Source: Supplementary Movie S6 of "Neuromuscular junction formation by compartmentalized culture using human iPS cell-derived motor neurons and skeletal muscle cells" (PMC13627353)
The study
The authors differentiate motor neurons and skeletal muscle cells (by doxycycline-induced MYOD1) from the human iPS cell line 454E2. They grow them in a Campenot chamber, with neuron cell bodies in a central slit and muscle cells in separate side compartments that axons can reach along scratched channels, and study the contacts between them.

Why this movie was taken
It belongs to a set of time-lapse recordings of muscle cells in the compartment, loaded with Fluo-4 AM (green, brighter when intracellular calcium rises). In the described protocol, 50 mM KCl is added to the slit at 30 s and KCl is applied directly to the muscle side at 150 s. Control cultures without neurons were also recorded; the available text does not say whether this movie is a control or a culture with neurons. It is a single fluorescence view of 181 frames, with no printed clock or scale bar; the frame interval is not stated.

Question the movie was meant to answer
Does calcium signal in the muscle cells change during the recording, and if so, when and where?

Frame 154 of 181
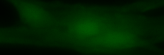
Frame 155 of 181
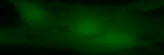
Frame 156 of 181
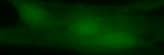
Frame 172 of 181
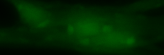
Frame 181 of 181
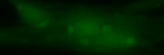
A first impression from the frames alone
Paired compact Fluo-4 sites appear at the poles of every broad oval after the shared calcium rise, and outlast it. Seen: six compact sites form three pairs, one at each end of each oval. A darker gap separates the central oval from its sites. They emerge from 156 and are clear by 160. Between 156 and 172 most gain 12-19% while the broad glow loses 9-15%, and to 181 they fade only 3-7%. Opposite trends in one field cannot come from lamp change or uniform bleaching. Established: Fluo-4 AM can be trapped in organelles as well as cytosol, and nuclei often show a broad Fluo-4 glow. Inference: the ovals may be nuclei or thick perinuclear regions. The sites would then be polar organelle clusters (mitochondria, Golgi or reticulum) that take up calcium from the cytosol and hold it. The background does not predict a paired polar arrangement repeated in three cells. A focus shift revealing fixed dye-rich structures is the main rival.

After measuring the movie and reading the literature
Calcium glow lingers at both cell-oval tips
In one recording of human stem-cell-derived muscle cells, all six small spots at the ends of three bright ovals (probably nuclei) peaked slightly later and faded less than the ovals after potassium was added, perhaps because organelles there hold calcium; the same pairing was seen at only 2 of 9 ovals in other recordings.

First, what is missing: there is no organelle or nuclear marker, no reference dye and no blocker, and none can be obtained from these files. One available test also went against the reading: in Video_1, after direct KCl, the sites neither lagged nor kept the second rise.

What is seen. In the main movie, direct KCl brightens the whole field at frame 154. Six of six compact sites, two at each of three ovals, then peak later than the ovals (frames 159-168 against 157-158) and gain 9-23% from 156 to 172 while the ovals lose 10-16%. At the end they keep 77-87% of their rise, the ovals 56-61%. They are the top six contrast gains in the field. Their raw onset is shared with the ovals, so the difference is in holding rather than in a separate start.

Focus is an unlikely cause. Fine contrast elsewhere fell while that of the sites rose, edges and position were stable, and the central oval's two sites began to stand out before direct KCl, after that cell's own rise, while the other four barely changed. This corrects the first reader, who dated all of them from 156.

Elsewhere the result is mixed. Two of five other movies repeat it. In Video_1, before direct KCl, one cell's glow half-rises at 146-148 and two sites at one end at 157 and 159; these keep 40% and 34% when the glow is back below its starting level. Its neighbour has a pair, visible from frame 1, that loses 18% against 41%. In Video_2 one pair keeps 0.62 and 0.59 against 0.41, without lag, and another oval has a late site at one end. In all, 2 of 9 ovals elsewhere carry a retentive pair, 2 have sites at one end, and 5 show none clear. These were placed by eye, so the counts are rough.

The mechanism is inferred. Slow, sustained mitochondrial calcium after potassium is known in muscle fibres, and mitochondria pack at nuclear poles in heart cells, though those zones look darker in Fluo-4. Calcium held by polar organelles is my best reading; a slower transient in thick cytoplasm or overlying cells remains open.

The text and Supplementary Fig. S3 do not report the sites; the Figure 5 image could not be opened. What is new is narrow: a live, paired, pole-located retention of calcium signal in some human iPS-derived muscle cells.

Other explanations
1. Focus shift exposing fixed dye-rich bodies: about 10%. For: liquid just added; a blurred late image fits frames 141-152 slightly better than a sharp one (0.205 v 0.224); the Video_1 right-hand pair is visible from frame 1. Against: fine contrast away from sites fell, 0.049 (154) to 0.044 (166), while at sites it rose 0.032 to 0.051; cell edges unchanged; pre-KCl, single-cell gains in the main movie and Video_1 while the other half of the Video_1 field stayed at 0.074-0.073.
2. Thick cytoplasm or small overlying cells with a slower ordinary transient: about 20%. For: raw onset shared with the ovals; one-ended and absent cases; second Video_1 response not retained. Against: paired positions at 3 of 3 ovals in the main movie.
3. Fixed bright structure unmasked by falling glow: about 5%. Against: raw brightness rises 9-23% while ovals fall; site-minus-ring grows.
4. Contraction or swelling: about 4%; drift at most 0.25 px.
5. Lamp, bleaching, scaling, saturation: under 1%.

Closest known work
Nearest: PMC6026899 (opened, passages): high potassium causes slow, sustained mitochondrial calcium, maximal at about 30 s, in isolated muscle fibres. Same: depolarisation, delay, persistence. Differs: targeted sensor; surface against inner mitochondria, not nuclear poles.
PMC9527904 (opened, passages): mitochondria packed at both nuclear poles buffer calcium in cardiomyocytes. Same: polar place, uptake. Differs: heart, beat-scale, polar zones darker in Fluo-4.
PMC12284475 (opened, passages): acidic calcium stores at nuclear poles in atrial cells; static labels.
PMC6775114 (opened, passages): kinesin, nesprin-1 and AKAP9 at outer poles of nuclear chains in human myotubes; fixed cells, no calcium.
PMC12559808 (opened, no match).
Left as new: only the live, paired, pole-located retention of Fluo-4 signal in human iPS-derived muscle cells.

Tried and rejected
Lamp, bleaching, drift, saturation and splice checks. Blurring late frames to mimic early ones: almost no change in residual, uninformative. Automatic peak lists in Videos 1-5 caught many edge artefacts, notably Video_2 with clipped background; the Video_2 pair was placed by eye instead. My first filing called Video_2 unresolvable; the closer crop corrected that. Video_3 spot (9,163): contrast grows but retention 0.77 is close to the nearby oval's 0.71, and it has no partner. Video_5 spot (28,204) keeps 0.44, inside the range of its ovals (0.20-0.49), beside a moving edge; the left end of its left oval peaks late (168) and keeps 0.68 against 0.49, but is not compact. None counted.

